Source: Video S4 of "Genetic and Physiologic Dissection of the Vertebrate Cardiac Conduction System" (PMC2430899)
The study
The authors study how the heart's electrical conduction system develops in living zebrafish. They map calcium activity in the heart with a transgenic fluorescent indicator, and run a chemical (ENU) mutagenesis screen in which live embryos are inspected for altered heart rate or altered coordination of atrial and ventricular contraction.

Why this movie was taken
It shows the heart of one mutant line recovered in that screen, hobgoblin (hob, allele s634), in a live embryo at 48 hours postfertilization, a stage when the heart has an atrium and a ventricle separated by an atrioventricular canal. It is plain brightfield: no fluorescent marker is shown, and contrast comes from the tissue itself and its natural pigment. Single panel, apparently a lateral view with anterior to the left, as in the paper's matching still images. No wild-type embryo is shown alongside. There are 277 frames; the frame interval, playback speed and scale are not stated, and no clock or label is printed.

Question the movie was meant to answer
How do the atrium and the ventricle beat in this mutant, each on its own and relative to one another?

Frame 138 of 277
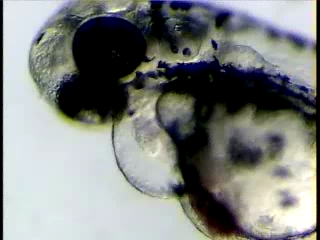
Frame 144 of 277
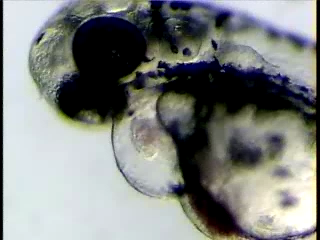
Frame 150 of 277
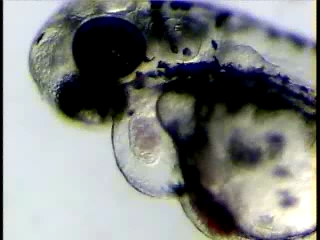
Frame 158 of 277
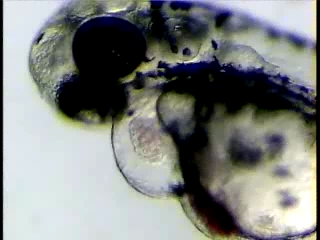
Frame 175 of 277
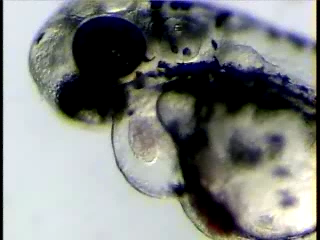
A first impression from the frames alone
Blood appears to leave the ventral ventricle without a ventricular contraction. Blood streaks reach the ventral end at frames 157-158, but by 165 that end is pale and the blood lies in mid-heart, although the chamber has kept its length. The same change occurs from 259 to 267. Blood may flow back toward the relaxing atrium through a canal that does not seal when the ventricle stays slack. Diastolic atrioventricular regurgitation is known in human heart block, and embryonic hearts at this stage lack mature valve leaflets. If so, unanswered squeezes mainly move blood back and forth, giving little net filling. Blood could instead settle, turn out of focus, or lie in an overlapping atrium.

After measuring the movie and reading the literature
Blood leaves the resting ventricle's tip between beats
In one heart-block mutant fish, the blood-filled far end of the ventricle turned pale once in every long pause (6 of 6) without a full ventricular contraction, but this came as the next atrial squeeze seemed to begin, not as the atrium relaxed, and backward flow was not shown.

Backward flow was not shown. It needs cell tracks through the atrioventricular canal, which this movie cannot give, and an optical-flow test found no blood stream separate from wall motion. That test was insensitive, since it also missed the stream during obvious filling.

What is seen, in one hobgoblin embryo, is regular. The ventricle contracts about every 51.6 frames; the gap between heart and yolk, my proxy for atrial squeezes, changes every 12.9 frames, about four times per ventricular beat. Once in every long pause the blood-filled ventral end pales, in 6 of 6 windows, by about 16-25 grey levels, while fluid, yolk and brain barely change. It also pales in a box that follows the tip, and mid-heart darkens, in 5 of 5 complete windows.

The first reader thought the chamber kept its length. It loses about 2.6 of 49.7 px before the next filling, in 5 of 5 windows, against about 11 px in full contraction. The tip also swings. Length in one projection is not volume.

The proposed cause fits the timing poorly. In 6 of 6 windows the step in paling falls while the gap is brightening, when the atrium seems to be emptying rather than relaxing. Only the slow recession before and after the step would fit a relaxing atrium. That squeeze gives no meaningful filling (-1.0 to +0.5 px of tip extension, 6 of 6), while the one before it gives 6.5-8.0 px and the one after it 5.2-7.5 px (5 of 5 each).

I still favour a small return of blood through an open canal, at about 45%. Tugging of the ventricle by the atrium is close behind at about 35%: at the step the rim moves more than the lumen in 6 of 6 windows, and rocking could itself brighten the gap. Outflow leak, a weak ventricular response and an overlapping atrium remain open.

The paper reports block, reduced output and edema, but no ratio, filling or reverse flow for hob in the passages and figures viewed. Reverse flow is normal at this age, about 35% of the cycle, and falls when the heart is slowed, which argues against simply expecting more of it here. Diastolic backflow in human heart block is known. The calcium movie opened carries no blood signal, so there is no control. What is left as new is the unequal effect of successive squeezes in one embryo.

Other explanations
1. Mechanical rocking or tugging of the ventricle by the atrium with little net flow (about 35%). For: one-frame step, tip swing, rim moving more than lumen in 6 of 6. Against: a tip-following box pales in 5 of 5 and shortening continues for about 10 frames. Rocking could also brighten the heart-yolk gap and so blur my squeeze timing.
The rest share about 20%:
2. Redistribution inside the chamber, settling, or an overlapping blood-filled atrium making the dark core. For: mid-heart lies where chambers may overlap. Against settling: too abrupt. Against overlap alone: the tip itself retreats.
3. Passive forward leak through the outflow tract. Would also empty the tip dorsally; not separable.
4. A weak, partial ventricular response to that squeeze. For: rim retreat of 1.6-3.5 px in a few frames. Against: systole gives 6.5-8.6 px. Not excluded.
5. Defocus. Unlikely: ventral texture does not fall (about 11.6 -> 14.0-14.7) and pericardial-rim sharpness is flat; but whole-heart sharpness dips about 10%.
6. Compression or illumination. Rejected by static controls and heartbeat locking.
Rhythm caveat: since only alternate squeezes fill the ventricle, a 26-frame atrial cycle (2:1 block) with a second mechanical phase is not wholly excluded; 4:1 is favoured by 21 gap peaks.

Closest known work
Nearest: PMC2773122 (passages read). Reversing AV flow measured in wild-type zebrafish at 36-58 hpf (retrograde fraction 35% in 48 hpf controls). Same: stage, canal, reverse flow before valves. Differs: flow was measured, and the passages read do not cover AV block. It also counts against a simple reading: slowing the heart by 30% REDUCED the retrograde fraction by as much as 60%.
PMC8680153 (opened): diastolic mitral regurgitation in high-degree AV block. Same proposed mechanism; adult human.
PMC3936829 (passages read): medaka embryos with back-and-forth heart flow linked to abnormal atrial/AV-canal contraction after cold-induced bradyarrhythmia. Differs: cold, and the atrium expands as the ventricle starts to contract.
PMC2430899 (source, passages read): AV block only.
Left as new: only the pattern within the long pause of one AV-blocked embryo, with one atrial squeeze that coincides with emptying of the ventricular tip and does not fill it. Seven searches found no report of flow in hob/tcf2 hearts.

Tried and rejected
Automated ventricle contour locked onto wrong edges; areas not used. Left-edge tracker hit its limits. Red-minus-green rejected because chroma is blocky. A check failed on black frames and array shape, a check on array shape, and the a check difference sheet was blank; redone in a check. Single red cells could not be followed in kymographs. Optical flow did not separate blood from wall even during clear filling, so its failure to find a dorsal stream is weak evidence, but it is not support.

